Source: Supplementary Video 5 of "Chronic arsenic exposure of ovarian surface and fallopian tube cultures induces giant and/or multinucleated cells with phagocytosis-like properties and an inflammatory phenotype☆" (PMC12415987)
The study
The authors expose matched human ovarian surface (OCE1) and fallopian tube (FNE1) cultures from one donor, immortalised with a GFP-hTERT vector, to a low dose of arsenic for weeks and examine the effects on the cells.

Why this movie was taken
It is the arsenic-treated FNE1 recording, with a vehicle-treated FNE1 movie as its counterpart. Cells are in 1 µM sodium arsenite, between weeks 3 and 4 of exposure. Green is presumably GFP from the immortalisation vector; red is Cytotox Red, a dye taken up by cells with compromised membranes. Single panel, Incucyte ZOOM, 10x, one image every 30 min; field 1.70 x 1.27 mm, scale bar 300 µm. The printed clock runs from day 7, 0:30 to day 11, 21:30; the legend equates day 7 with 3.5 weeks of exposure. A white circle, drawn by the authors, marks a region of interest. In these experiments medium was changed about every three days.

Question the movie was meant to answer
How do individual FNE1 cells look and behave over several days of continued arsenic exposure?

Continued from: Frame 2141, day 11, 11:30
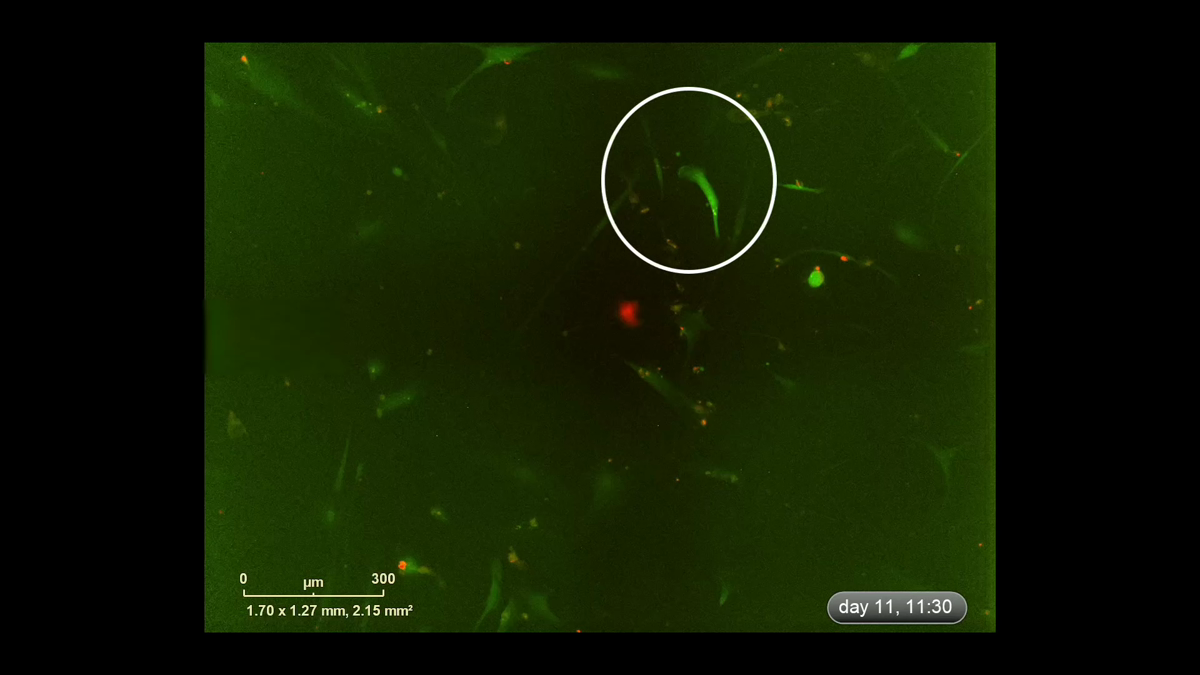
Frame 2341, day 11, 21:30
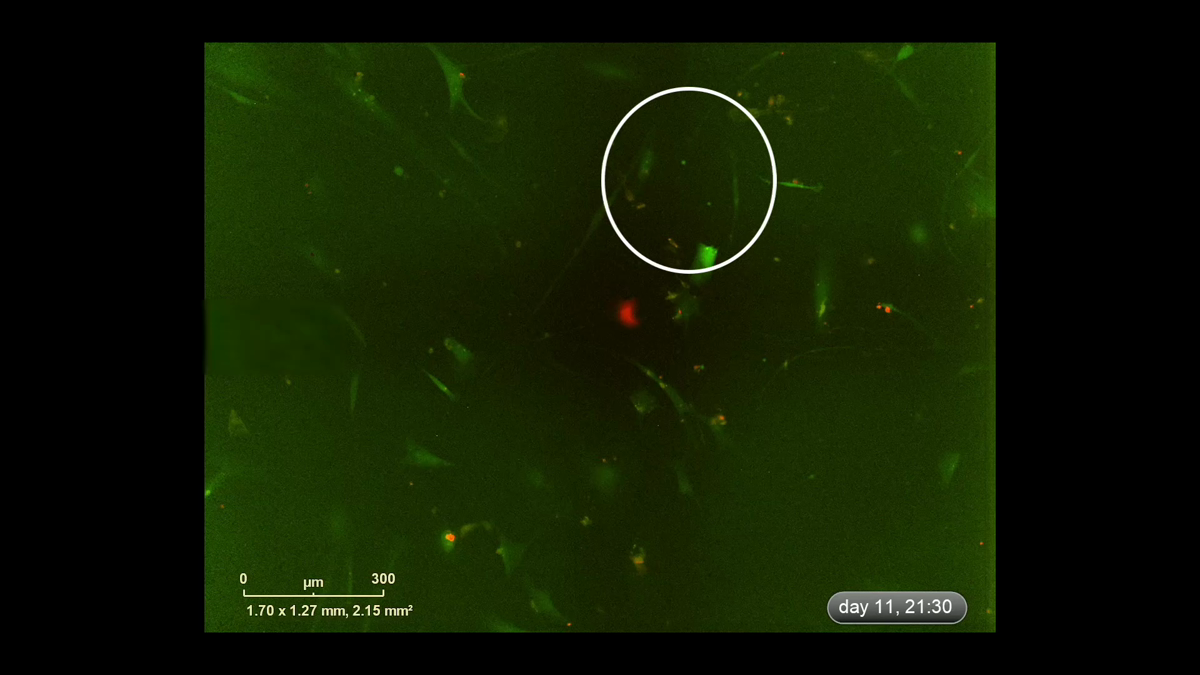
The rounded mass below the circle recovers: from 12:30-13:30 it re-spreads into a dim fan and later drags a narrow, bright rear. At least one living cell was inside it, so it was not dying. The rear carries somewhat more diffuse Cytotox signal than the fan, as remains of the engulfed or attached partner might, but this is weak evidence; recovery from mitotic arrest or stress also fits, and no daughters are resolved. Its bright Cytotox-positive body comes beside the passing spindle's own by 16:30, and both leave with the spindle, so this cargo was probably surface-bound and passed between cells.

The circled FNE1 cell pulls in its tail by 13:00, stays compact and barely travels until 16:30, then runs about 190 µm in 5 h (roughly 40 µm/h). Its bright body trails a thin margin before flattening by 21:30, as in its day 9 run. It ends undivided and with its membrane intact after about four tracked days. Its motility is episodic, not steadily failing.

A thin neighbour inside the circle is round from 15:30 to 19:30 and elongated but still single at 20:00. That is longer than the divisions seen on day 10; delayed mitosis without cleavage or reversible detachment could explain it.

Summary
In this arsenite-exposed FNE1 culture, few surviving cells crawl among dead ones. Their front spreads, probably by actin protrusion, while the rear stays stuck until contraction frees it, it tears, or the cell reverses. The culture starts sparse and ends slightly sparser: GFP-positive objects fall from about 68 to 54 in the field, while in the vehicle movie they double from about 250 to 500. The circled cell is large, about 5,000 µm², several times a typical vehicle cell. It moves episodically: about 23 µm/h early, about 80 µm/h near day 9, 0:30-2:00, about 15 µm/h by 14:30, a stalled tail and reversal on days 10-11, then about 40 µm/h. It often turned away after meeting neighbours, consistent with contact inhibition. It captured a corpse from day 8, 17:30 and another near day 10, 1:00, then shed part of the cargo on day 10. It did not divide in about four tracked days, but two other cells did (day 10, 9:30-11:00 and 15:30-17:00). A long-rounded body at lower left lost its GFP and became Cytotox-positive at day 8, 12:30-14:00.

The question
Over several days of arsenic, individual FNE1 cells stay alive, elongated and motile, often bear debris, and switch between spindle, branched, fan and compact forms. Vehicle cells are also elongated and motile, so spindle shape and migration alone are not arsenic effects. What sets the treated culture apart is low density, lack of net growth, many corpses (almost no Cytotox signal with vehicle) and large cells laden with debris. These are single fields, and low density may itself alter behaviour. Division still occurs but is rare. Cytotox-positive objects fall from about 58 to 10 while background is constant; followed stationary corpses dim as well, so this does not show that death stops. The authors chose the circled cell and their legend calls it a giant cell engulfing apoptotic remnants. The movie supports large size, capture and transport, but not apoptosis as the cause of death, digestion, or polyploidy.

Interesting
1. Survivors acquire, tow and shed corpses, and cargo passes between cells on day 11. GFP over the first captured corpse doubles even while it hangs on a strand, suggesting that host cytoplasm wraps it. Towing is fairly certain; complete uptake is not. Many normal human cell lines can phagocytose dead cells [PMC6695441]. Confocal z-stacks with a membrane dye and pH-sensitive corpse labelling would distinguish uptake from adhesion; annexin V blocking would test phosphatidylserine recognition.

2. The large circled cell remains motile yet undivided for about four days while other cells divide. This could mean arrest, senescence or polyploidy despite hTERT, or a long cycle. Non-division is fairly certain, arrest is not. DNA content, FUCCI tracking, EdU, p21 and senescence-associated β-galactosidase in treated and vehicle cells would test it.

3. On day 10, 16:00-17:30, a spindle with diffuse Cytotox signal and a GFP-positive neighbour become one mass, which stays round until about day 11, 12:30 and then re-spreads. Cell-in-cell engulfment is possible; in human epithelia entosis can follow loss of matrix adhesion or mitotic rounding [PMC5505699]. Mitotic arrest is an alternative, since a month of 0.5 µM arsenite delays mitotic exit in other epithelial cells released from nocodazole arrest [PMC6420791]. Confidence is moderate for the merger and low for its nature. Two-colour labelled cells with H2B-fluorescent imaging would separate them.

